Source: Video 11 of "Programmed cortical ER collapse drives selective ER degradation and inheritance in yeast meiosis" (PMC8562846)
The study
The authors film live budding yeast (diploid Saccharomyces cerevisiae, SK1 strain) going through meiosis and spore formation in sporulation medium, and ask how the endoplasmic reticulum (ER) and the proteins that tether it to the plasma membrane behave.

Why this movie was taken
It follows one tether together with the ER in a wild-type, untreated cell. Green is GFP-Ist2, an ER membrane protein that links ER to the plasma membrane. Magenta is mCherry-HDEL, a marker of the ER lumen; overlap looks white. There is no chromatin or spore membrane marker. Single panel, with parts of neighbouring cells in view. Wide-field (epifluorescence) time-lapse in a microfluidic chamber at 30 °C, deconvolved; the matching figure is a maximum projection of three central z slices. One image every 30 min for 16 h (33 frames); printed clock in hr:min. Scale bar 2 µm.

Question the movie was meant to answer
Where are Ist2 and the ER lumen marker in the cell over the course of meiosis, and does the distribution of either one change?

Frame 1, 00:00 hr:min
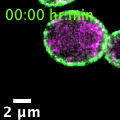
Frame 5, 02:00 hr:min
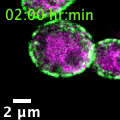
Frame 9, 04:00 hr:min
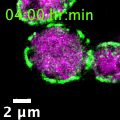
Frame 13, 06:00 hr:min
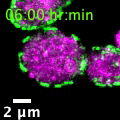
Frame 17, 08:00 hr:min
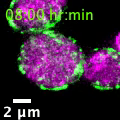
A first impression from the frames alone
The ER lumen marker leaves the cortex within about an hour while Ist2 condenses into arcs that hold their places. The frames show HDEL following the Ist2 rim at 02:30. By 03:00 to 04:00 Ist2 forms short bright arcs with a dark gap between them and the HDEL-filled interior, and the arcs keep their positions to 06:00. Ist2 is an integral ER membrane protein (established), so it cannot stay without some membrane. Inference: cortical ER probably splits into a released fraction and small, lumen-poor patches still bound to the plasma membrane. That would require scission, or severe flattening, of the ER around each tether cluster. Such sorting would leave the tether behind and release the rest of the ER.

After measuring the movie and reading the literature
Most ER leaves the membrane; tether islands stay
In the one yeast cell measured here, most of the ER marker left the cell edge over about two hours during meiosis while islands of the tether Ist2 stayed put, which is what the authors already reported for this same cell and for ten cells in total.

What could not be tested comes first. No opened movie pairs Ist2 with an ER membrane marker, so scission or flattening of the retained ER is untested, and the Rtn1/HDEL movie was inconclusive. The loss of lumen marker per Ist2 arc was seen in 1 of 3 cells in this movie; the two neighbours, unstaged and partly in view, did not show it.

What is seen is clear. In the central cell the Ist2 rim opens into arcs, its Gini rising from 0.09 to 0.21 at 02:30, 0.37 at 04:30 and 0.40 at 06:00. Arcs keep their places: the rim at 04:00 matches 06:00 with r = 0.85 against a null of about 0.38. A second Ist2 cell, V7, behaves alike (r 0.70 and 0.85 at 120 min, nulls 0.51 and 0.46), and V10 shows arcs by eye. Condensation is not shown, since arc green does not rise and is near saturation.

HDEL leaves the rim of the central cell gradually: 109 at 01:00, 80 at 02:30, 38 at 04:00, 25 at 04:30, slower than 'about an hour'. On arc cores it falls from 96 to 41, then returns to 77 by 07:00. The fall holds in 3 of 3 sectors, at three thresholds, and is not explained by shorter arcs blurred along the rim or by bleaching, because a neighbour's rim stays level.

Are the arcs lumen-poor? Arcs read 41-55 against 5-12 in gaps at the same radius, and HDEL tracks Ist2 (r 0.66-0.86). But against this, gaps measured from the visible cell edge look like arcs (42 vs 44 at 04:30), a distinct HDEL peak under arcs is weak or absent in some frames, and frame 13 is not significant. So some lumen probably remains, though haze limits the claim. The right-hand patch, which the reader excluded, regains strong HDEL (137-153).

The paper already reports the event in this cell (Fig. 2G), ten-cell Gini curves (Fig. 2H), lumen on Tcb3 islands and PM-bound ER by EM (Fig. 2B-C), and proposes sorting into retained and collapsed domains and reticulon-mediated fission. Figs. 1 and 3, S1-S3 agree.

What is left is one cell's unreplicated twofold fall per arc. Thin tethered layers under wide-field projection are the likelier cause (inferred); flattening, which Ist2's sheet preference would allow, remains possible.

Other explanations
(1) Islands become lumen-poor by flattening or sorting: 0.1. For: arc cores 96 to 41 in 3 of 3 sectors, robust to threshold and arc length; Ist2 favours flat sheets in mitotic cells. Against: 0 of 2 neighbours show the fall, though they are unstaged and partly in view and the upper one has few usable pixels; right-hand patch regains 137-153; values rebound by 07:00.
(2) Optics: depth projection, deconvolution and saturation lower apparent HDEL: 0.3. For: three-slice projection of deconvolved wide-field, interior magenta rises 83 to about 160. Against: along-rim blur alone is far too small. Depth effects not testable here.
(3) Bleaching or rescaling: below 0.05 (neighbour).
(4) Green crosstalk as all arc HDEL: below 0.1 (5th percentile of red at bright green 13-19, frames 9-10).
(5) Shrinkage leaving the dark gap: about 0.1; fitted axes stay 32.8 x 28.0 to 33.4 x 29.0 px, but these follow Ist2, not the cytoplasm, so this is not a full test.

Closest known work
Nearest: PMC8562846 (source, opened): same cell, arcs, ER departure, sorting and fission proposal; it reports islands as lumen-containing. Left as new: only the unreplicated twofold, partly reversible HDEL fall per arc in one cell, and the numbers for arc persistence. PMC6863393 (opened, passages): Ist2 mainly on flat cortical ER sheets, tricalbins on tubules, in mitotic cells; no meiosis. PMC6711709 (opened, passages): background that cortical ER leaves the cortex in meiosis; no tether islands in passages returned. PMC3392263 (abstract only): Ist2 sets cortical ER amount and ER-PM distance; no meiotic collapse. Four searches found no other paper on meiotic Ist2 islands.

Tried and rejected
Bleaching/scaling; along-rim blur and arc shortening as cause of the drop; threshold and sector choice; crosstalk as sole arc HDEL. V18 Rtn1/HDEL ratio: inconclusive, rim correlation falls to about 0 and the outline is loose. V16 Scs2/HDEL streaks by eye only, Scs2 is a collapsed tether. V10 has no lumen marker. First neighbour-rim script failed from a mask error and returned no rim values; redone in a check. Upper rim left out for clock text and neighbour contact.

